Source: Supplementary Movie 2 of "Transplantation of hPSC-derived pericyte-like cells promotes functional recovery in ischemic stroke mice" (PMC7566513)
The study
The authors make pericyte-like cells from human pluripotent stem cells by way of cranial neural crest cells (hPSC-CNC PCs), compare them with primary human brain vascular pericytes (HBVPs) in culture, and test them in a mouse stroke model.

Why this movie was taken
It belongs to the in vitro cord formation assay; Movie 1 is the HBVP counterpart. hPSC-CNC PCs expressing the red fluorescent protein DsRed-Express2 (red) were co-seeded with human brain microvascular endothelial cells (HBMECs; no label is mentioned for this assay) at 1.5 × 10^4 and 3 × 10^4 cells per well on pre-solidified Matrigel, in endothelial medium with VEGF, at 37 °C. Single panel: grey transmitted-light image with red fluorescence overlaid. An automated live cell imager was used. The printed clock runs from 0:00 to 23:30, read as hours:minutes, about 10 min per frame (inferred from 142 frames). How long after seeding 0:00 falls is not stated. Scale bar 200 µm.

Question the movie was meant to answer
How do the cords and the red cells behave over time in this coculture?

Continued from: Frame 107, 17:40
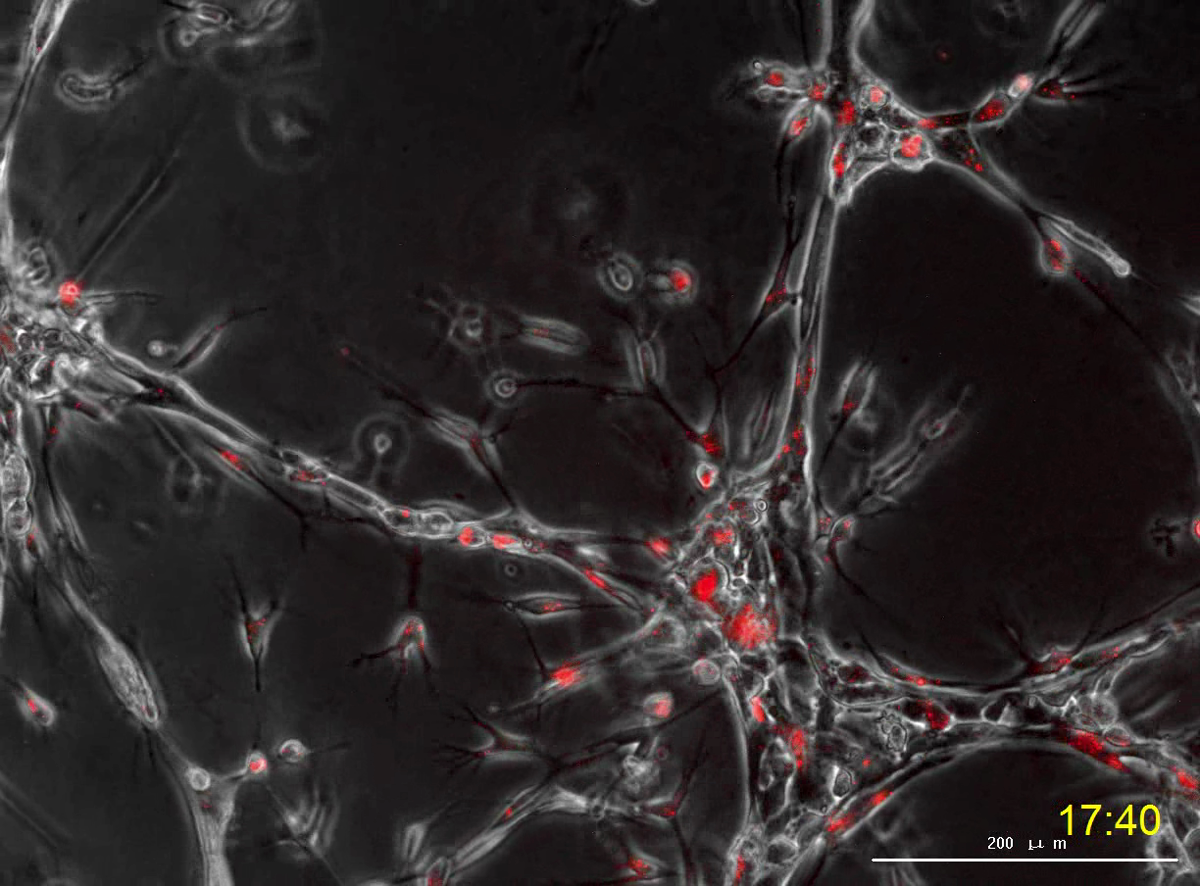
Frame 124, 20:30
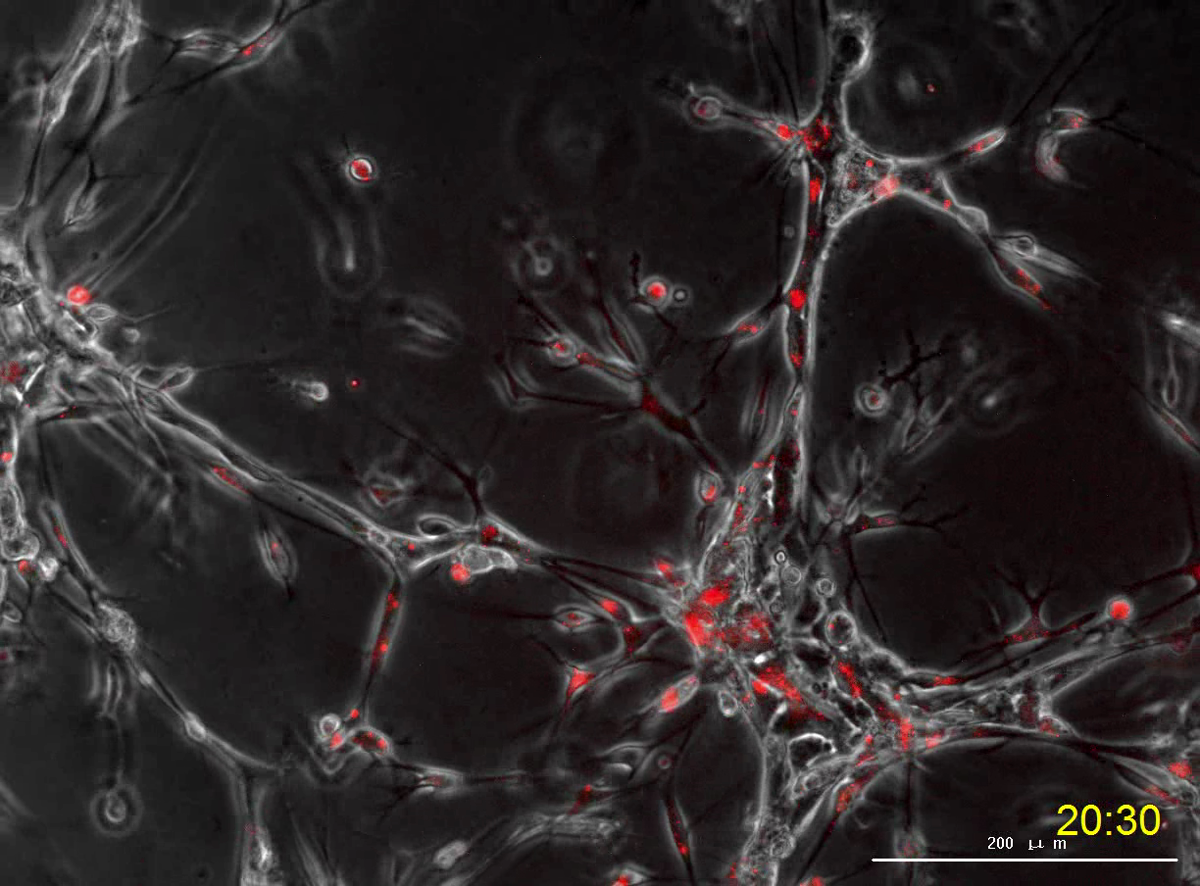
The network is loosening at its margins while pericyte-like cells help build new branches. The DsRed cell that left the underside of the central cord keeps advancing, by roughly 70 µm, but its trailing thread parts, leaving a gap between 18:10 and 18:50. From 18:40 a second DsRed-bearing process comes down from the cord along the same path and rejoins it by about 19:00; by 19:20 to 19:30 a continuous strand links the cord to cells below. The cord is pulled into a fork at its base, so the link probably bears tension. One pericyte-like cell thus appears to lead the bridge and another to complete it, although unlabelled cells may contribute.

Above the node, the exploring cells merge into a thick, DsRed-bearing stem with fanned branches.

Beyond the upper-right junction, the outgoing cord's far end is in view by about 19:20 as a rounded, blunt tip, so it has probably detached from whatever lay beyond. The junction shifts slightly nodeward, as unbalanced tension would predict, while DsRed cells spread out along the cord toward the node, reversing the earlier gathering; migration probably adds to towing.

The node's DsRed masses coalesce by 20:00, then partly loosen again. Persistent refractile rounded cells along the sheet may be stressed or extruded.

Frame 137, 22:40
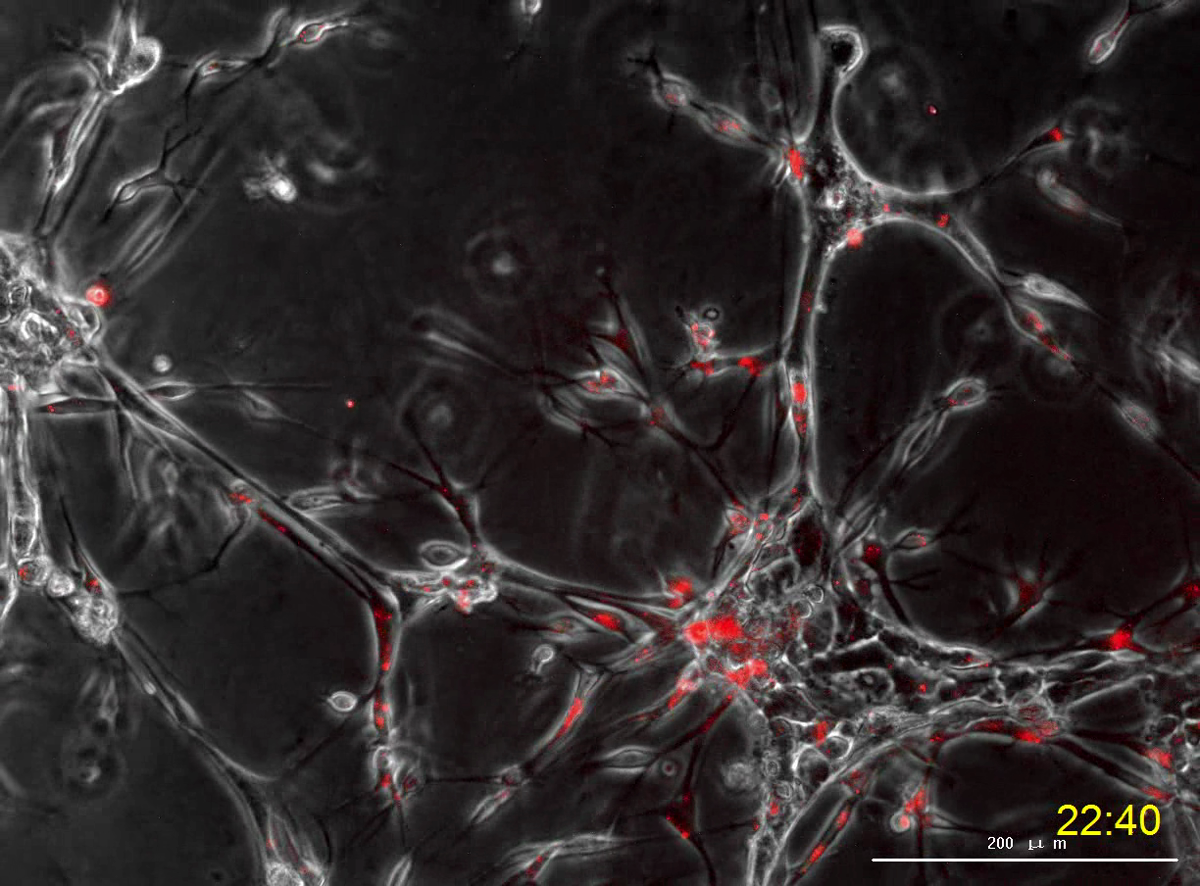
The network is still hauling its junctions inward while some weakly anchored cells fail. The upper-right junction moves roughly 20 µm nodeward, yet the blunt end beyond it barely moves and its stalk lengthens, so that end still appears anchored to the gel. The left-hand node also compacts.

Of the DsRed cells never incorporated, one isolated on bare gel dims steeply at 20:40–20:50, is dark by 21:20 and becomes an irregular, drifting remnant. Rapid reporter loss with collapse suggests membrane rupture and death. Another, above the node, breaks into lobes by 22:20 as a DsRed-bearing branch from the upper-right cord nears it; it blebs but keeps much of its DsRed, so death is possible, not shown. Along that branch, a second DsRed cell moves about 35 µm off the cord after 22:00, favouring active exit.

Attached DsRed cells fare differently: the rounded one beside the lower-right cord flattens onto it, while those on the recent link slide down as it straightens and lengthens.

The node's sheet opens again into a coarse lattice along that cord. Above it, a rounded, faintly DsRed cell respreads by 21:40 and aligns with unlabelled cells into a new outward spur, whereas the DsRed-bearing stem above the node thins, so its thickness was temporary.

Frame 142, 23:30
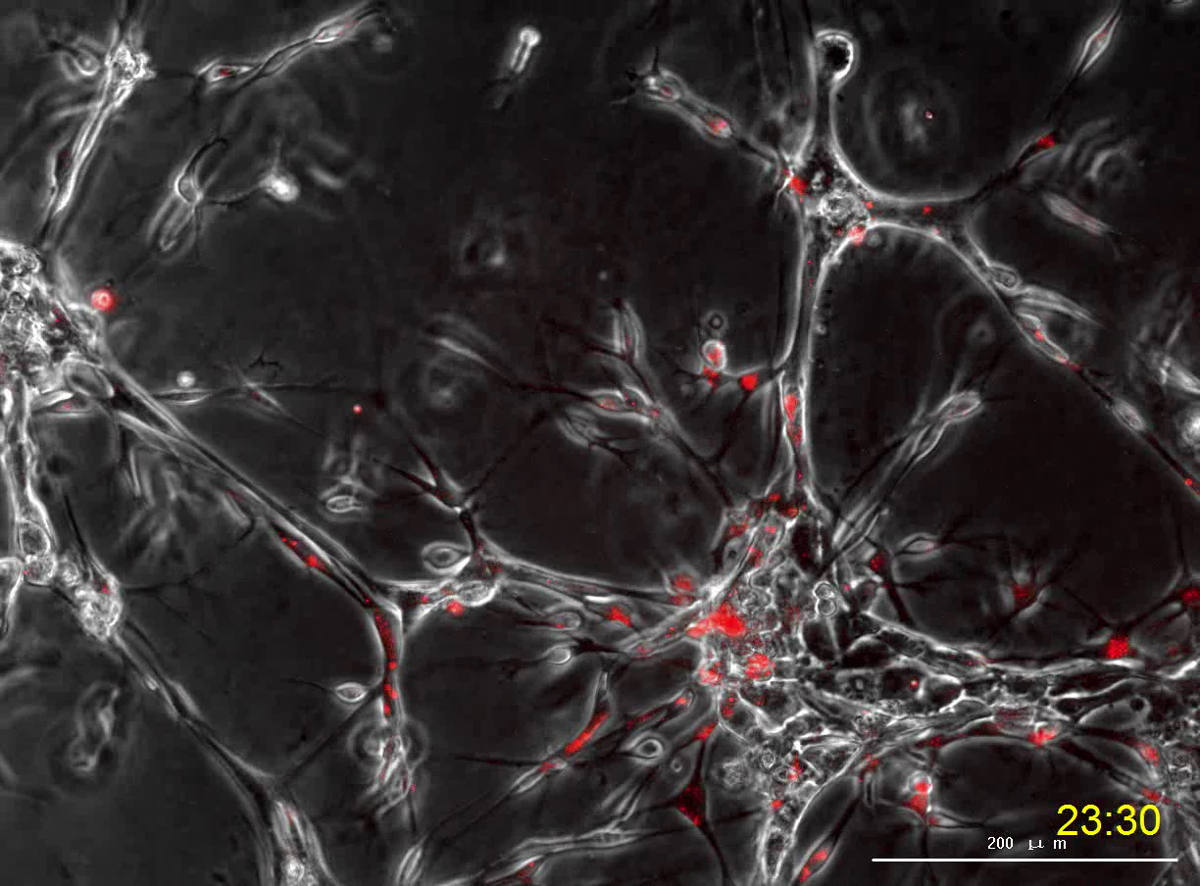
The network ends the movie intact but still remodelling. At the central node, unlabelled, presumably endothelial cells spread upward into the base of the upper-right cord, narrowing its dark opening. The lower DsRed mass stretches into an arc by about 23:00 and then splits into separate cells, so gathering there remains reversible. The upper-right junction creeps another 5 µm or so nodeward, probably still under tension.

On the central cord, DsRed cells travel roughly 35 µm toward the fork, mostly by 23:10. The fork barely moves, which favours migration along the cord over towing. An unlabelled spindle cell beside them withdraws and rounds up.

The blebbing DsRed cell above the node consolidates into a rounded body against the DsRed-bearing branch, still fluorescent, which argues against membrane rupture so far.

Across the recording, pericyte-like cells stay associated with cords that outlast many bridges. Without an endothelial-only comparison, this movie cannot show that they stabilise the network.

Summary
Brain endothelial cells, presumably the unlabelled majority, and DsRed-bearing pericyte-like cells share a contractile network on Matrigel. Adhesion and actomyosin tension probably reshape it, while protrusions add links. At 0:00 cords already enclose polygonal meshes, with most DsRed cells on them. Until about 2:50, thin processes bridge gaps, subdivide meshes and become cords. From then to about 11:50, strands zip together, small meshes close, overstretched threads fail and junctions move toward a central node; apparent divisions around 2:40, 4:20–4:30 and 6:00 probably add cells. By 7:40 fewer, larger meshes remain. By 14:40 branched cells and chains radiate into the gel while cells spread as a sheet beside the node. Later, compaction and loosening alternate. One DsRed cell leaves the central cord around 15:40–16:10, a second DsRed-bearing process follows it from 18:40, and a DsRed-bearing link stands by about 19:30. At 23:30 the main cords and node persist, coarser than at the start and edged with sprouts, while some poorly attached cells have rounded, drifted or probably died.

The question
The movie answers this partly. The cords coarsen and remodel but persist: 0:00, 2:50 and 7:40 show many meshes becoming fewer, and 23:30 shows connected cords remaining. Most visible DsRed cells stay associated with cords and junctions. They elongate, travel along strands (1:30–2:50, 22:40–23:30), gather reversibly at the node and enter sprouts (14:40, 16:10–19:30); some leave cords for the gel (5:10–5:20, after 22:00). Isolated cells more often stay round. The movie cannot show that DsRed cells stabilise the cords, because it has no endothelial-only control; in other work, umbilical vein endothelial networks on Matrigel are described as disintegrating only after 24 hours (PMC9600603), about where this clock ends. The companion HBVP movie, also one field, shows similar mesh loss and late sprouting, with a long cord thinning and breaking by about 17:50, but two fields cannot rank the cell types. This field starts after assembly and cannot exclude unlabelled pericyte-like cells or establish lumens.

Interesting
First, the network shifts from mainly closing meshes to also sprouting, clearly by 14:40. Radial sprouts also appear in the HBVP movie, so the shift is not particular to the stem-cell-derived cells. Cells may be invading softened or degraded gel, or responding to slackened tension; the cause is unknown. Protease or myosin inhibitors, with 3D imaging and bead-based traction measurements, could separate these.

Second, a DsRed cell seems to lead a new bridge and another DsRed-bearing process to complete it (15:40–19:30), so pericyte-like cells may pioneer branches as well as follow endothelium. I am moderately confident of the lead position, less so of exclusive ownership. Labelling both membranes, and ablating the leading cell, would test this.

Third, unlabelled cells round, double and flatten within cords (2:10–3:10, 4:10–4:40, 5:40–6:20), suggesting that division adds to a network usually attributed to rearrangement. These three events are convincing by shape, but their contribution and the cells' identity are uncertain. A nuclear reporter, an endothelial label and cell-cycle inhibition would show whether division affects cord persistence.

